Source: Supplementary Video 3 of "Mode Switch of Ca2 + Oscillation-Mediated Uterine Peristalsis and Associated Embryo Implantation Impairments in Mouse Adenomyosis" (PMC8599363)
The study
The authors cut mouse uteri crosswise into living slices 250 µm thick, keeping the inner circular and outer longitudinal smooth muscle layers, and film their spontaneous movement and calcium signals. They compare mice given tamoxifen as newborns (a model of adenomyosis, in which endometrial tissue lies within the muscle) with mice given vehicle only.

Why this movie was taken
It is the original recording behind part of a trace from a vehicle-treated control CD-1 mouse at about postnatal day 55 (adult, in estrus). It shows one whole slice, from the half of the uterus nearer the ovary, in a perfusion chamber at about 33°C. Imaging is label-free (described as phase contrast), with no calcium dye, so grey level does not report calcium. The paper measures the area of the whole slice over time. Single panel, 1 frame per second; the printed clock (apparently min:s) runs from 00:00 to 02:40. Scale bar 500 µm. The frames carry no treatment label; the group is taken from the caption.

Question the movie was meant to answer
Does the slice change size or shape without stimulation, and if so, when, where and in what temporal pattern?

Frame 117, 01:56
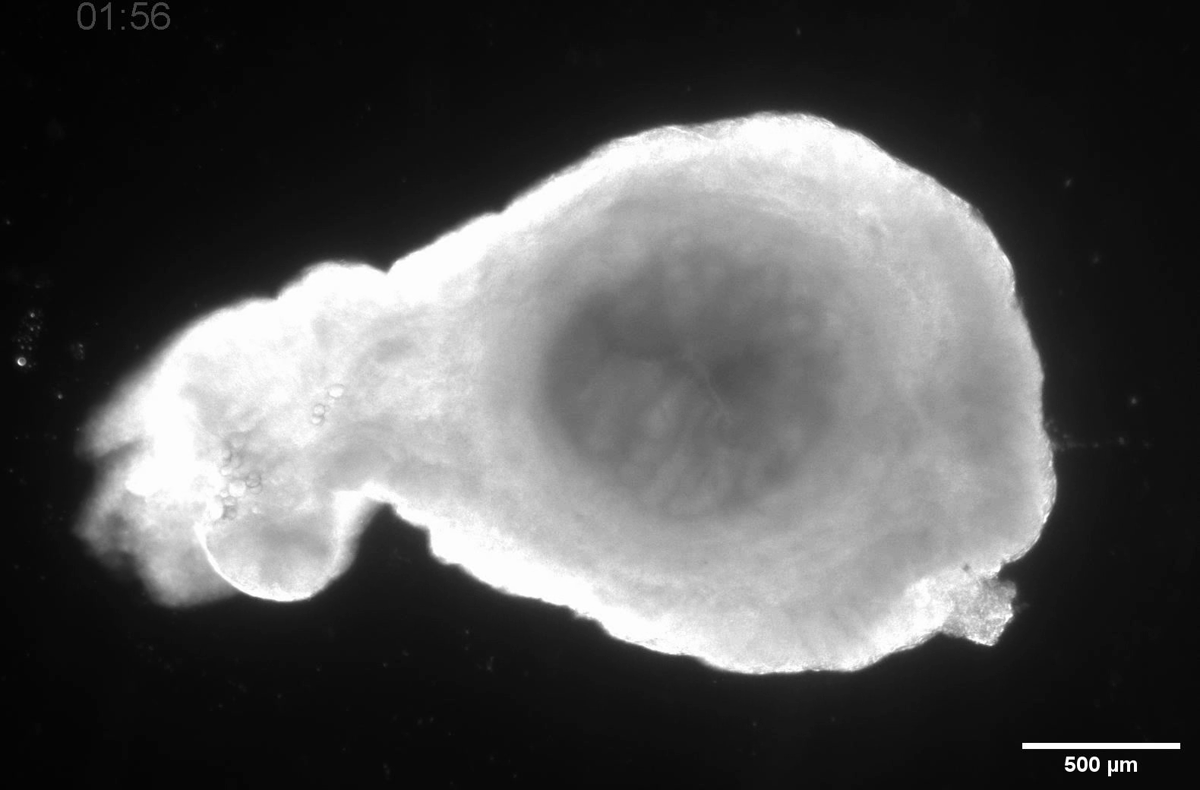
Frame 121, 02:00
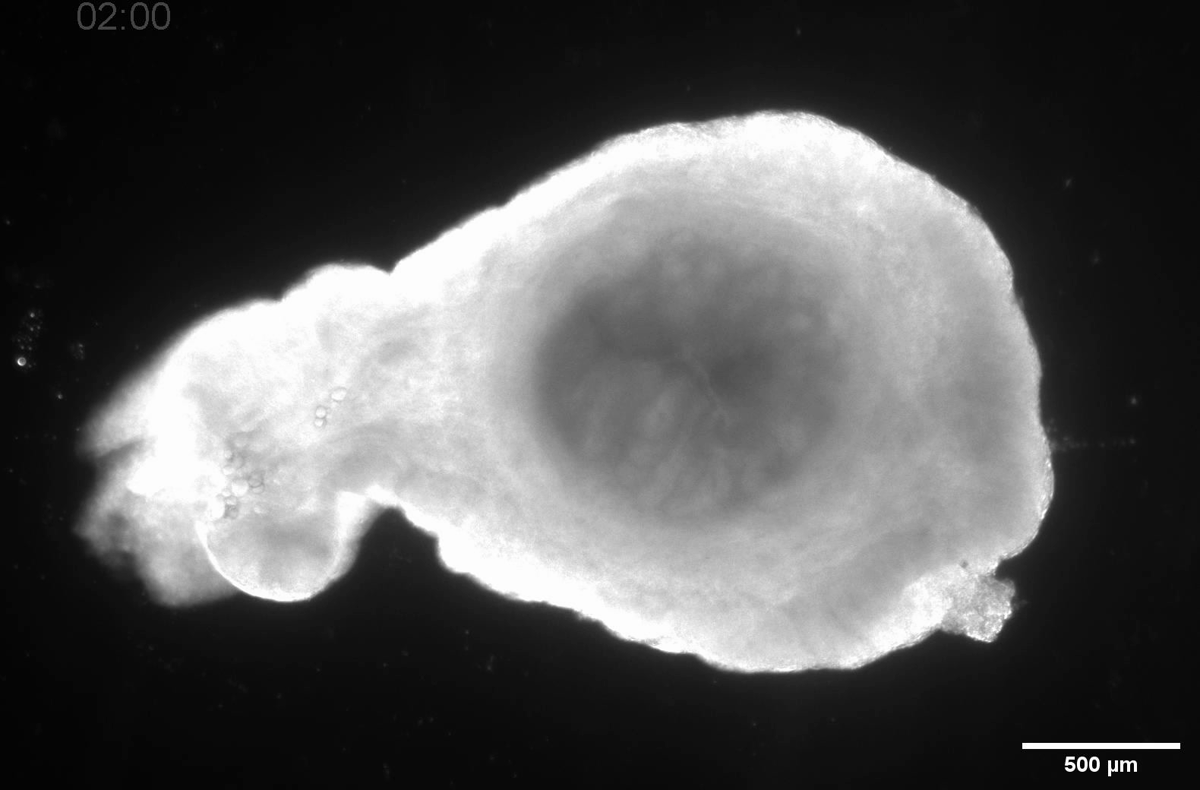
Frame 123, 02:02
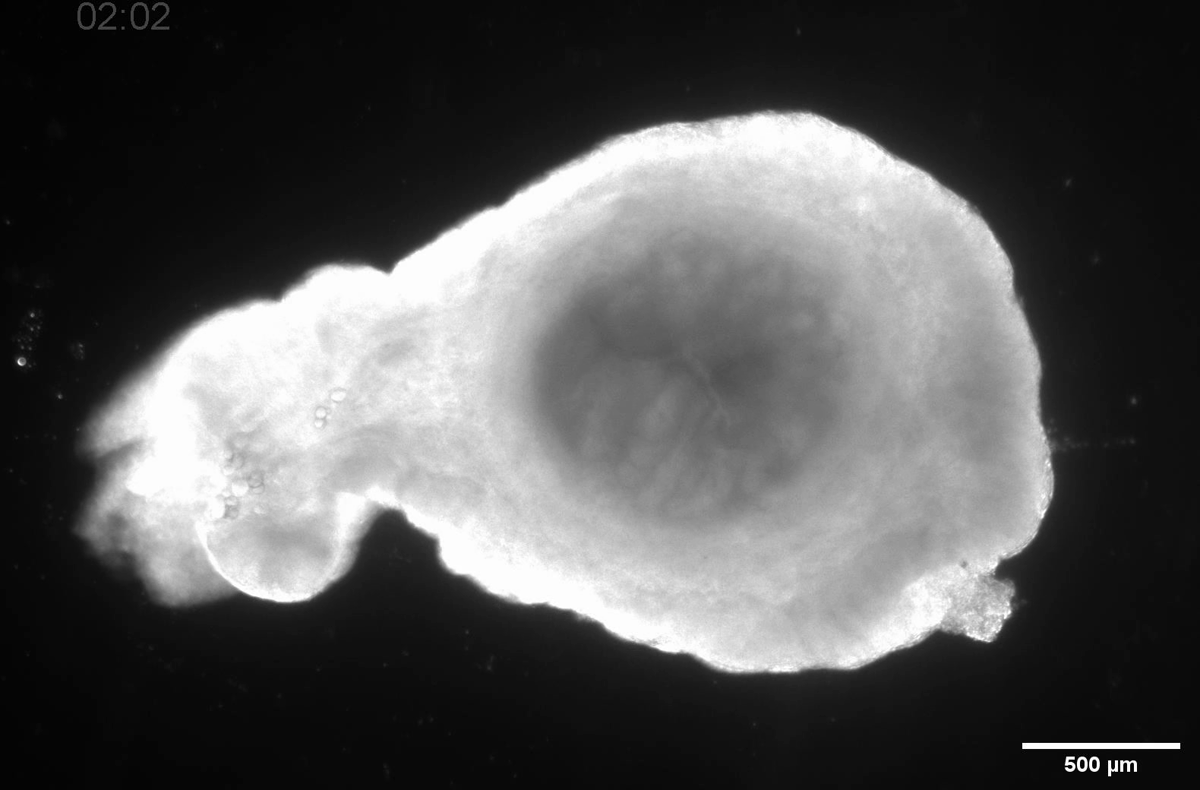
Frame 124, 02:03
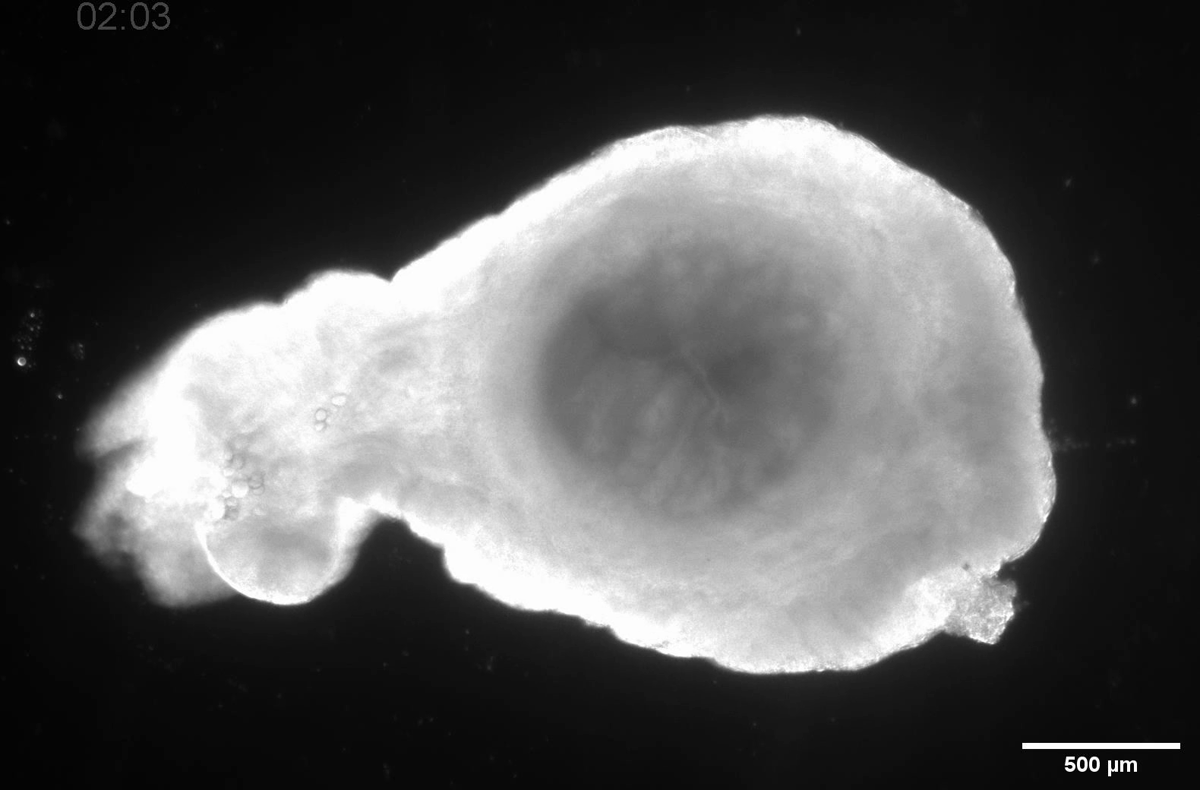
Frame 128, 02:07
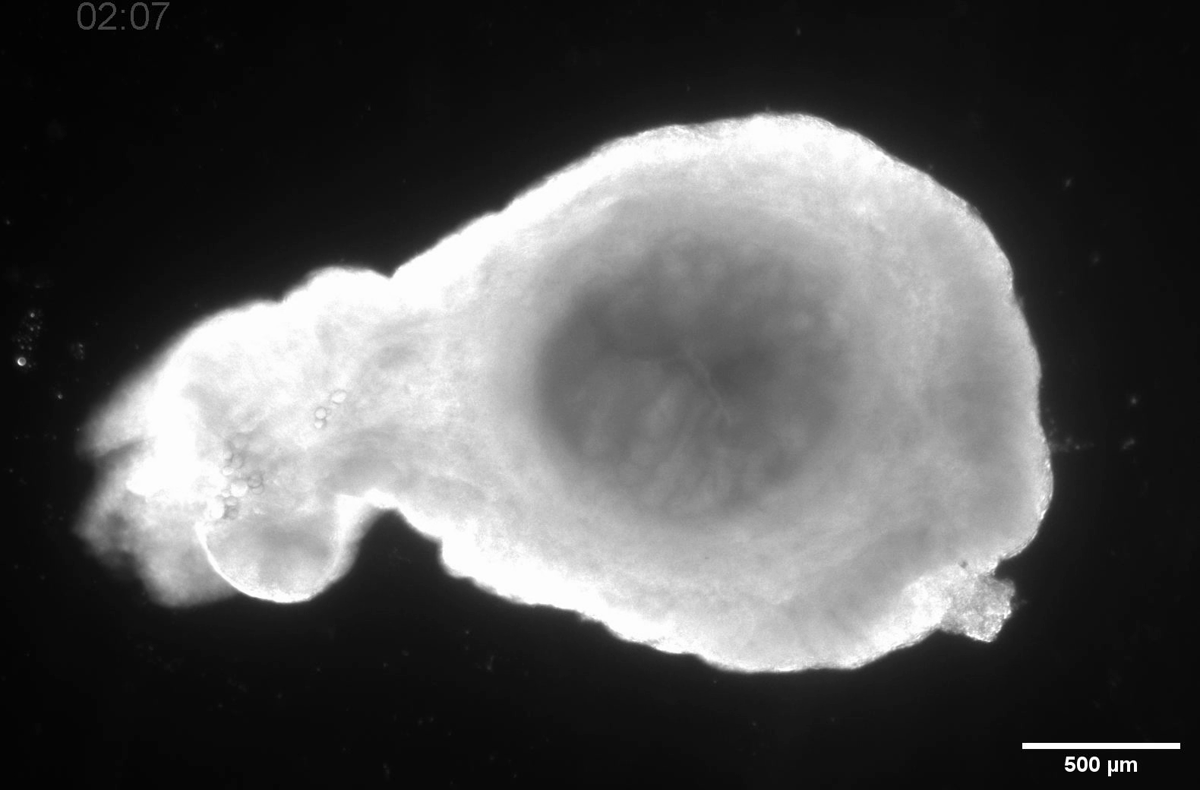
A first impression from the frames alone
The fifth contraction starts in a reversed pattern and reaches the mesometrial side last. Seen: at 02:03 the mesometrial base and adjoining wall move toward the notched flank, and that flank's serosa slides away from the junction, opposite to the four earlier starts. The far endometrial border is already coming in, and the lumen stays sharper than usual at onset. By 02:04 the flank reverses and the mesometrial border follows. Inference: a different part of the ring led, so one slice can probably be activated from more than one site. This is the best evidence in the movie against a softer mesometrial wall as the only reason that side usually moves first. A brief contraction of smooth muscle in the mesometrium itself could also pull the base this way.

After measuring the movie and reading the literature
One uterine contraction starts from the opposite side
In a living ring of mouse uterus, five of six contraction starts began on the side attached to the mesometrium, but one began on the far side about a second before the attached side followed; the movie also appears to come from a tamoxifen-treated mouse, not the control its caption states.

What cannot be tested comes first: no calcium was recorded in this slice, so first activation is inferred from movement, and the reversal is one event in one slice at 1 frame per second.

A cross-section of uterus is a ring of circular muscle with the mesometrium on one side. In 5 of 6 starts the mesometrial/upper-left wall leads: the base and notched flank are drawn up, the near endometrial border comes in, and the far border comes in with it or up to a second later.

The remaining start, at 123->125, is reversed. The base moves 9 px down instead of 5-7 px up, the flank slides away from the junction, and the far border leads (4.5 against 2.3 px), then the mesometrial border follows (5.3 against 0.7 px). The first reader asked for strain maps. In the first step the lower far-side arc shortens 4.5% while the upper-left arc is stretched 1.8%; in the four other contractions the upper-left arc shortens first (1.8-5.3%). The order holds in four flow settings. Stage drift and repeated frames do not explain it. Two details fail: the lumen is not distinctively sharper, and part of the mesometrial wall moves early, so 'last' is too strong. Downward motion of the base is also seen at 117->118, so it is not by itself the signature.

A pull by mesometrial muscle is unlikely, as the stalk does not shorten in plane. Wall softness cannot be the only cause of the usual order, because it would not swap within seconds. Two regional contractions a second apart remain possible; either way more than one part of the ring can lead.

In the paper's Video 6, a fluorescence movie at 0.3 s per frame, 3 of 3 events start at different places on one ring. That is another slice. Videos 4 and 5 show no clear reversal; Videos 1 and 2 do not decide it.

I found no report of start sites in the passages searched, nor in Figs 1, 5, 6, 7A,B, 8, S1 or S2. Shifting initiation sites are known in myometrium (PMC13134432), so this is a new case of a known kind.

For reuse, the movie's area trace matches the tamoxifen inset of Fig 5B in timing and shape, not the control burst of Fig 5A that the caption names. The captions of Videos 3-6 look shifted by one. The slice is very probably from a tamoxifen-treated mouse, and the reversal should not be quoted as normal behaviour. The deciding test is calcium imaging at 20 frames per second or faster in treated and control slices.

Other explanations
1) E5 is two regional contractions about 1 s apart (far side, then the usual mesometrial one) rather than one reversed wave. For: its second step resembles the usual first step (0.86, 0.82). Not separable at 1 frame/s; about 35%, and it also needs two leading sites, so it is a version of the best explanation.
2) Muscle in the mesometrium pulls the base down. For: base and stalk shear towards the notch. Against: stalk strain +0.39% along x, -0.08% along y, so no in-plane shortening, and the far lower arc shortens in the same step. About 4%; out-of-plane shortening untested.
3) A softer mesometrial wall with one fixed trigger. Against: stiffness would not swap within seconds; E2, also starting partly contracted, keeps the usual order. About 6%. Softness may still add to the usual order.
4) Sampling at 1 frame/s hides a fast mesometrial lead. Against: 122->123 shows only relaxation and the upper-left arc is stretched, not shortened, at 123->124. About 5%.
5) Stage drift, repeated frames: excluded.

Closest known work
PMC13134432 (opened), the nearest: review of myometrial pacemaking; action potentials start from multiple sites across the organ in several species, and 'mobile initiation sites' are proposed for human. Same: shifting start. Left as new: a swap between the mesometrial and far side of one cross-sectional ring, seen in movement, in a non-pregnant mouse slice.
PMC10844222 (opened): internal anal sphincter slices of about 250 um hold about three fixed calcium pacemakers. Same preparation type and idea; another organ, and one pacemaker seldom drives the whole slice.
Abstracts only: PMC6046083 (pacemaker zones at the rat placental interface), PMC6882407 (random contraction patches, pregnant rabbit uterus), PMC10973447 (electrical mapping, non-pregnant rat uterus).
Source PMC8599363: no onset map found.

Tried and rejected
Drift and repeated frames. Lumen sharpness as a marker: not distinctive. First sector-strain output was truncated before E5; rerun with arcs. Patch match at upper-left hit the search limit in E1 and was not used. Grey-mean map of Video 1 was invalid because it is colour-coded; repeated with colour inversion. Area trace cannot show the reversal. Two flow fields in Video 4 (62, 72) contain a patch of implausible vectors at one edge, so its cosines are approximate.

